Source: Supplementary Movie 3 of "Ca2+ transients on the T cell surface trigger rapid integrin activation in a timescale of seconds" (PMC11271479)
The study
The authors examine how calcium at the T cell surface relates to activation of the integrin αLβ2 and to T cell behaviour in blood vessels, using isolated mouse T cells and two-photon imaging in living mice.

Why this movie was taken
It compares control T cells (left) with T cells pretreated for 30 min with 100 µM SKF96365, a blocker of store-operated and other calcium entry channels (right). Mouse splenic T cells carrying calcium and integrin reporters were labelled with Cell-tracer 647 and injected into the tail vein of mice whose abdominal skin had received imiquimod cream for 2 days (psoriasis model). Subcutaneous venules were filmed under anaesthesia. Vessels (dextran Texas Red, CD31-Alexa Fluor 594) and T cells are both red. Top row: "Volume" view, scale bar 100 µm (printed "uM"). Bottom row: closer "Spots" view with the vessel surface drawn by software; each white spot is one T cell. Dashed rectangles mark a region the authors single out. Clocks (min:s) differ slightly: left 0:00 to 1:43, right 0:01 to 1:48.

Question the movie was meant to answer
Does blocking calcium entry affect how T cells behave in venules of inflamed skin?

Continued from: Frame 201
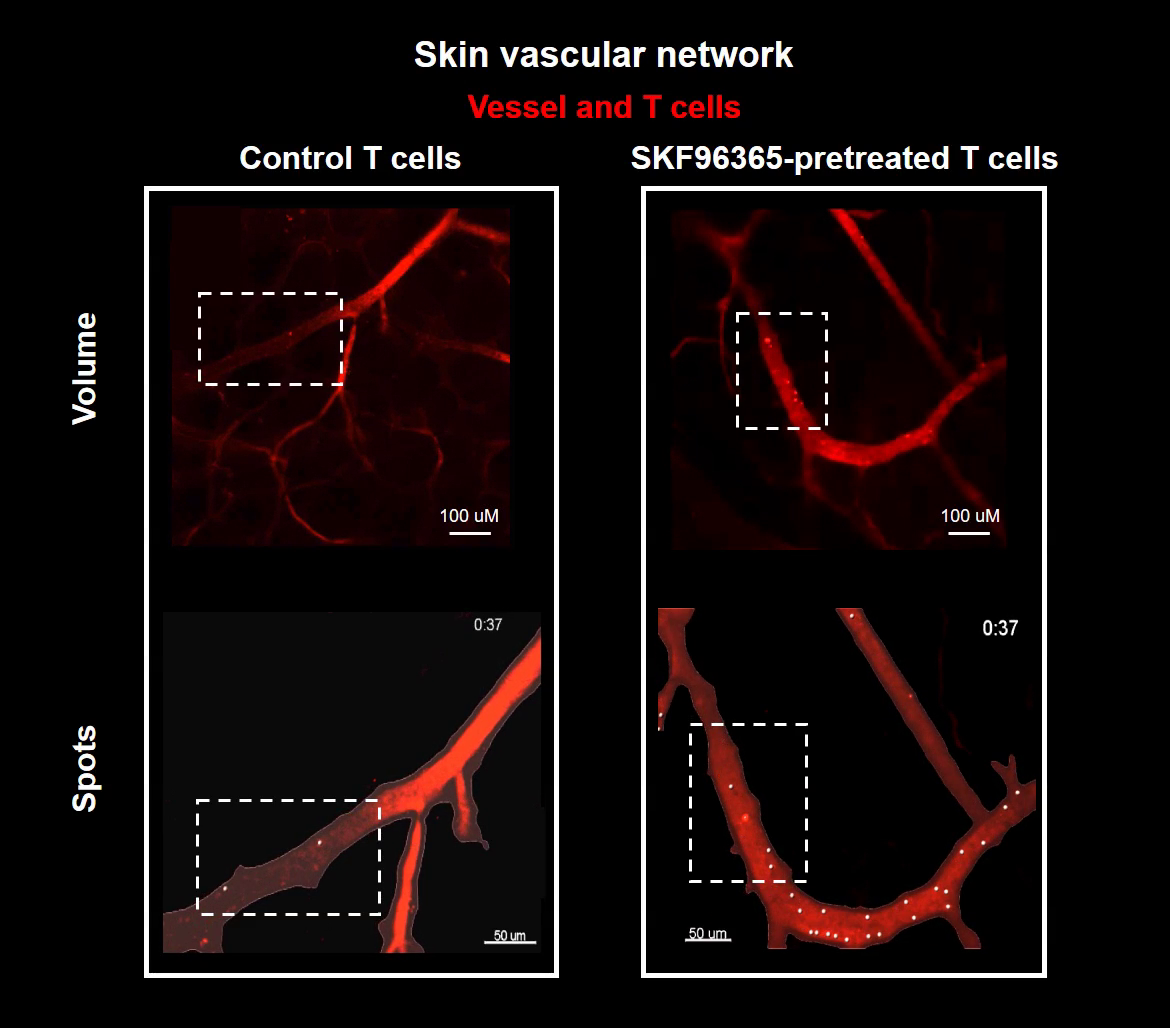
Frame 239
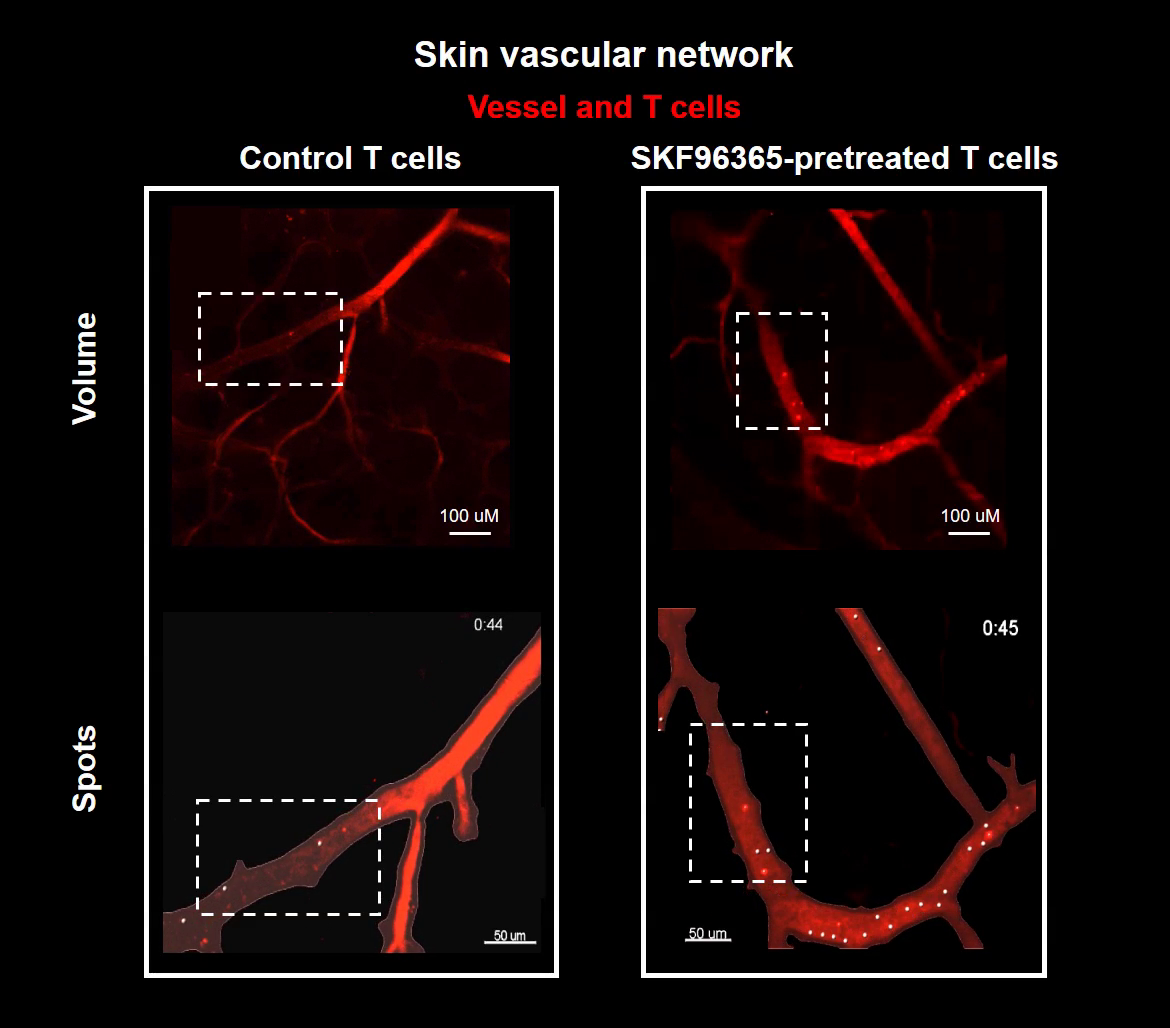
Firm arrest continues in the control venule: the long-held T cell keeps its place from 0:37 to 0:44, bringing its stay to about 44 s without resolvable crawling. The cell farther along the box is now marked in every image since 0:37, so it is held rather than repeatedly replaced. Just outside the box, another control cell appears abruptly at 0:40 at a site that was nearly empty a second earlier and stays for about 4 s. That sudden appearance is what a new capture should look like.

Two SKF96365-pretreated cells, low in the box and where the bend meets its side branch, also keep their sites, for about 44 s since 0:01. They are as firmly arrested as the control cell, through αLβ2 that does not need this calcium entry, other adhesion molecules or residual entry. Higher in the box, treated cells shift within a second or two, as rolling or passing cells would. The bend stays busy without clear build-up. Both vessels hold a stable minority, so any drug effect would lie in the fraction arresting, which these unequal deliveries cannot reveal.

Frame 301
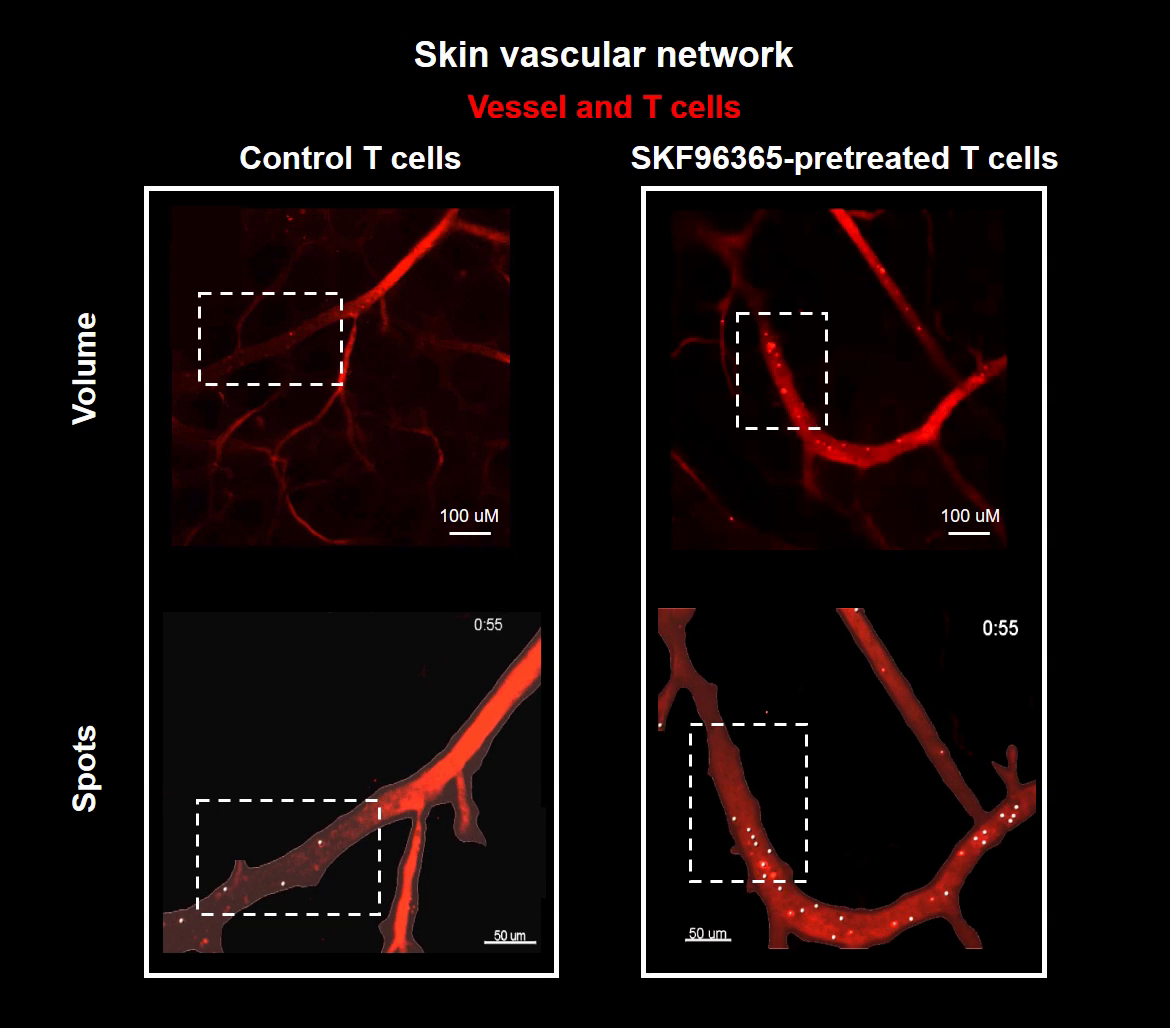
Control T cells in the boxed venule show a slowly growing held set. The long-arrested cell is still at its site at 0:55, about 55 s after 0:00. The cell farther along the box is found at its usual site again, and the one just outside has held to within a few micrometres for about 15 s, which now fits adhesion better than a brief tether. Another cell is marked between the two boxed cells from 0:50, but a dim body had already brightened gradually at that spot for some 20 s. It was therefore probably arrested well before it was marked, and 0:50 is not its moment of capture.

SKF96365-pretreated cells show mostly traffic around a few held ones. In the straight branch, a train of about four cells at 0:46 becomes two at 0:48, none at 0:50 and several at 0:51, as expected of cells carried by flow in bursts. The treated box rises from two marked cells to about seven by 0:55, too new to call adhesion. The low box cell keeps its site, about 54 s by now and missed only in one image at 0:47, as does the cell where the bend meets its side branch.

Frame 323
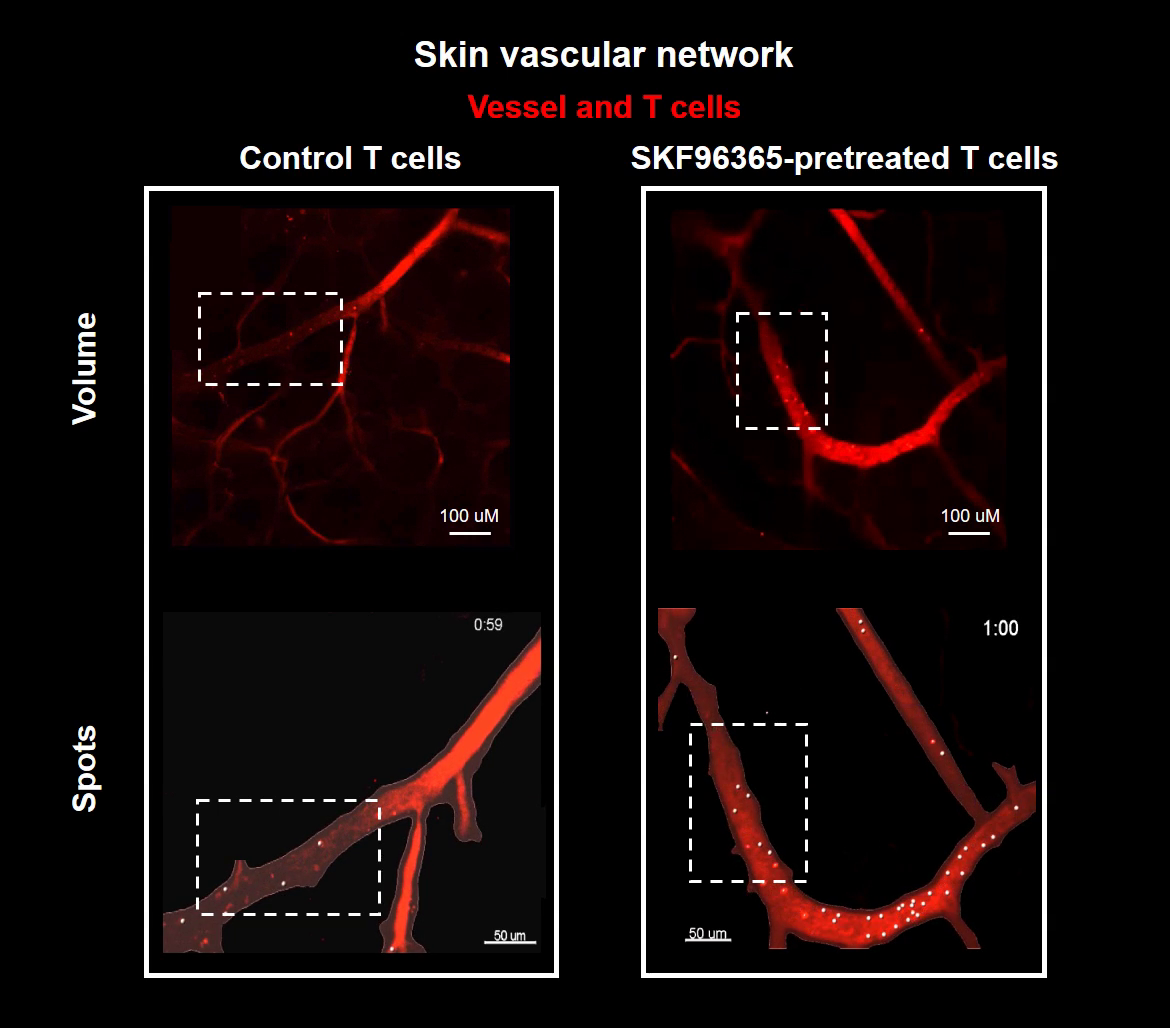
Control T cells keep their adhesion. All four marked cells, three in the box and one just outside, hold their places to within a few micrometres. The longest has now stayed about 59 s, and the cell marked since 0:50 keeps the site at which it had been dimly visible before, so αLβ2-type retention is stable rather than freshly won.

SKF96365-pretreated cells mostly travel as a burst. A dense group near the fork at 0:55 appears along the sloping limb at 0:57 and packs into the bend by 0:58–1:00, which shows movement from fork to bend at tens of micrometres per second. That fits rolling or slow near-wall flow, although crowding prevents matching individual cells. The crowd low in the box has largely dispersed by 0:57, with bright cells now higher up, so most of it was passing rather than adhering. The low box cell nevertheless holds through the burst, now about 59 s at one wall site, and so does the cell where the bend meets its side branch. Most passing cells thus fail to arrest in view, but unequal delivery and flow could produce that without any drug effect.

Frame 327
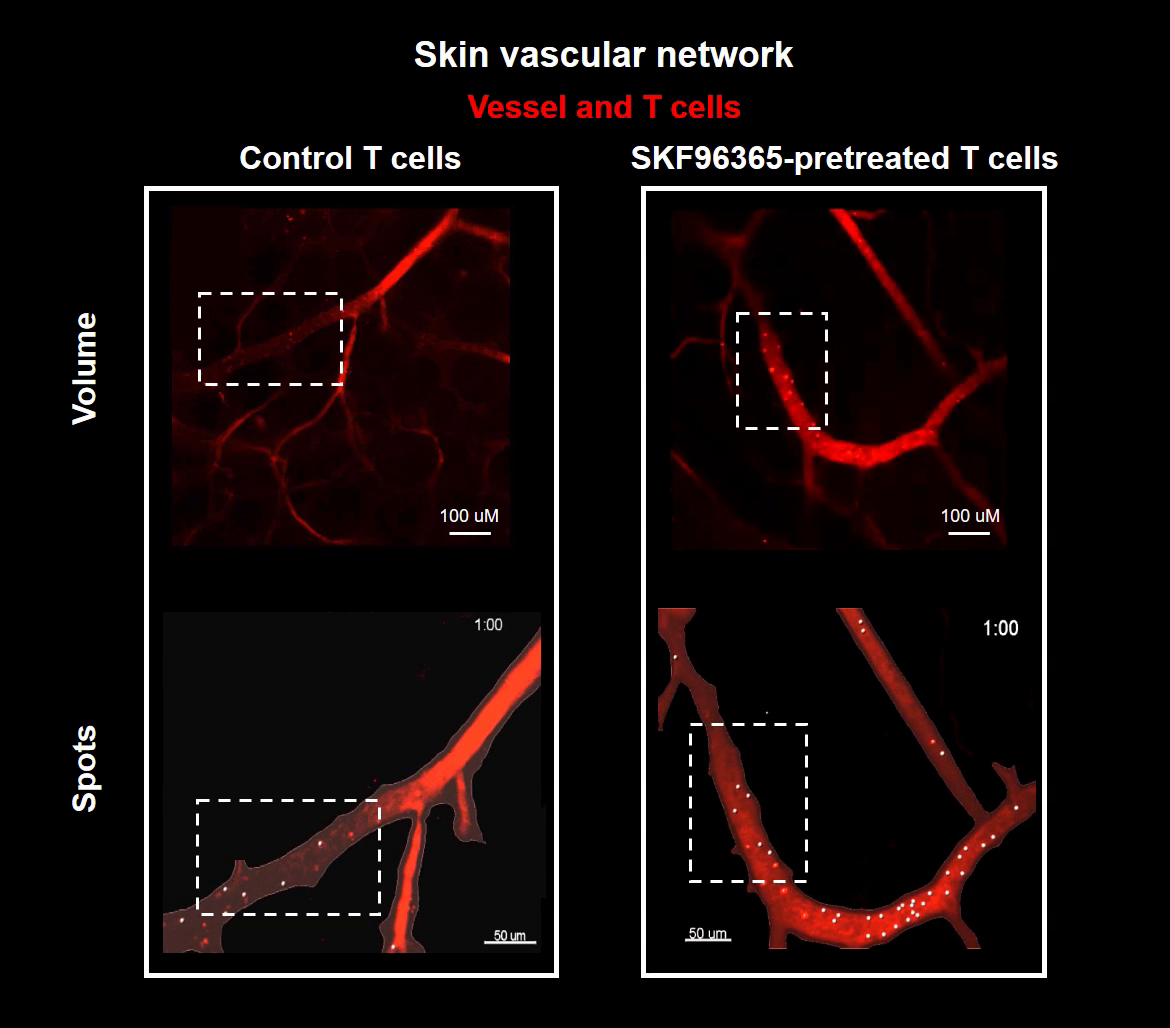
Control T cells keep their held set. The four marked cells stay within a few micrometres of their sites, so the longest stay is now about 60 s. A fifth cell is marked roughly 20 µm from one of the boxed cells, within several micrometres of an unmarked body visible there since about 0:48, so it is probably a cell already on the wall rather than a capture this second. Other unmarked bright bodies nearby include at least one in transit.

SKF96365-pretreated cells are probably moving on with the burst. In the wide view, the boxed limb's bright cells, previously concentrated low, now extend to its upper end in mostly new positions. That fits transit from the bend up through the box, although individual cells cannot be matched. In the straight branch, one bright cell's site empties and a dimmer one appears about 100 µm nearer the fork. If it is the same cell, it is moving far too fast to be arrested. The marked treated view has not advanced, so its unchanged spots are not evidence of retention.

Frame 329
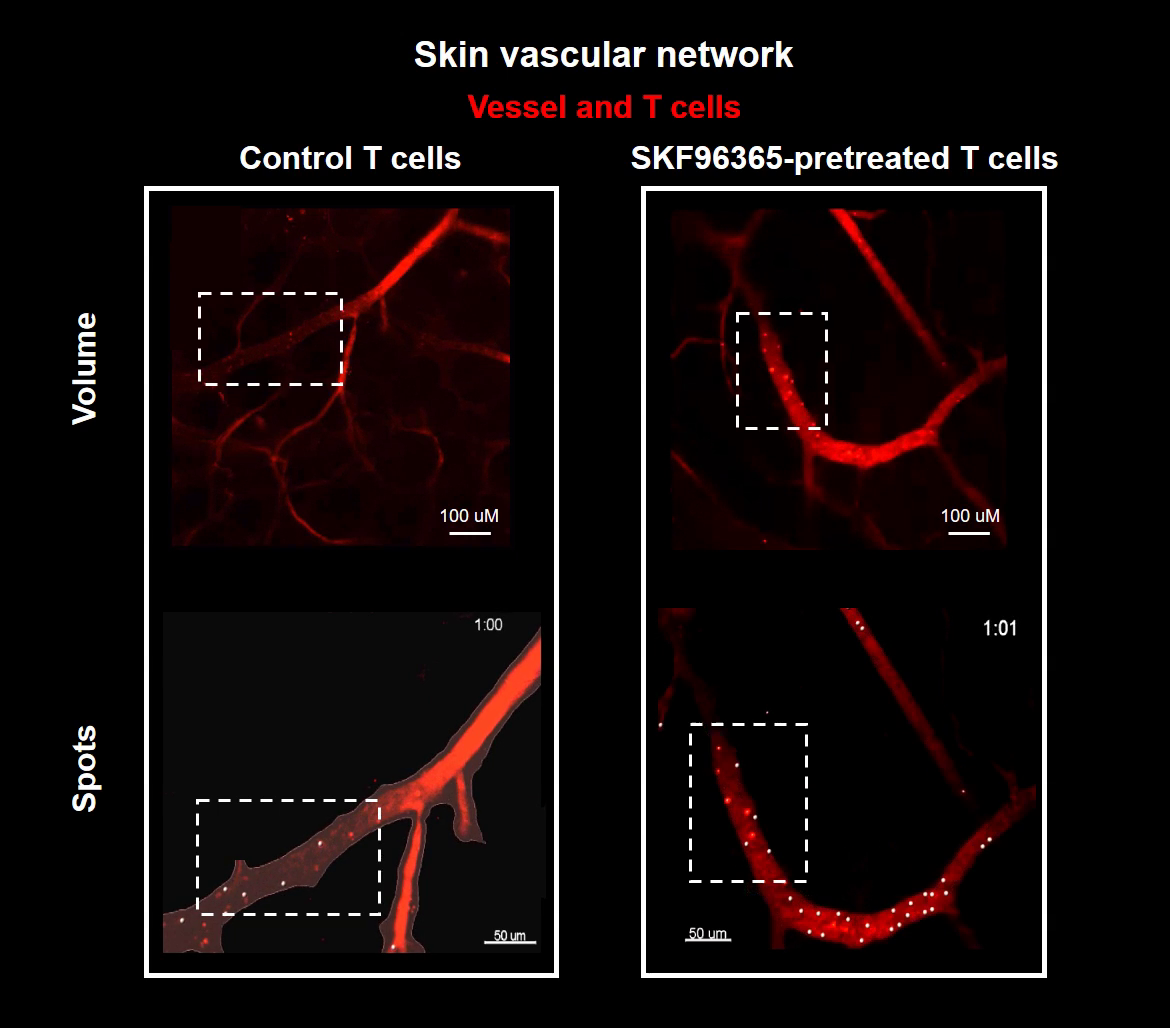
SKF96365-pretreated T cells are still moving through as a burst, around a few that stay. Within about a second, the dense knot at the fork side of the bend loosens and marked cells spread along the bend, while the sloping limb behind them thins to a couple. Bright cells now reach the top of the boxed limb. This supports transit from fork to bend to box at rolling or near-wall speeds, although individual cells still cannot be matched.

The low box cell stays at its wall site, about 60 s since 0:01, so it is firmly arrested in the middle of this traffic. Two cells on the sloping limb and a pair in the straight branch have near matches from 1:00, but one interval cannot exclude replacement. The straight-branch cell near the fork shifts about 50–60 µm by the close view's scale bar; the wide view's bar disagrees with it by more than half, so distances are uncertain, but the cell is not arrested. The vessel's narrower look reflects the missing drawn surface, not constriction.

The control view has not advanced, so it adds no dwell time.

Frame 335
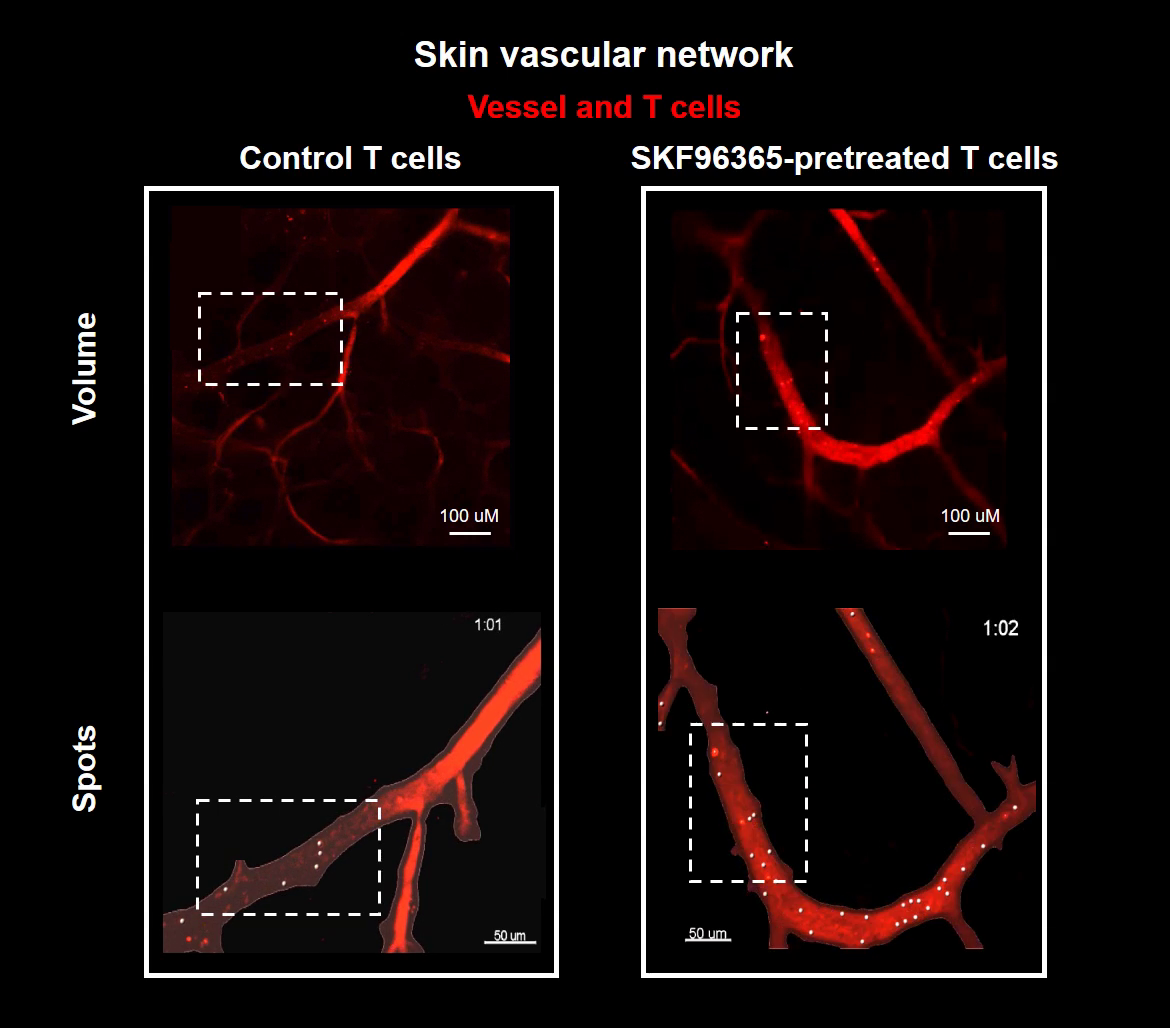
Control T cells keep their four held sites, now about 61 s for the longest. The fifth cell, about 20 µm from a held cell, loses its marker by 1:01, but a dim body stays at its place, so this is not release. Two other cells are marked within about 25 µm of the longest-held cell, and they are doing different things. One is rolling: it came from nearer the vessel junction, moving about 35 µm in the last second. The other sits where an unmarked body has stood and slowly brightened since about 0:20, so it was probably already adherent before it was marked.

SKF96365-pretreated cells keep turning over. Bright cells thin out in the upper and middle box, as expected if the burst is moving on, while more marked cells gather low in the box and the bend stays crowded. The straight-branch cell near the fork disappears and the pair higher up changes position, so that pair's earlier match is poor evidence of adhesion. The low box cell still holds, about 61 s, at the wall beside this crowd. The drug effect therefore remains unresolved.

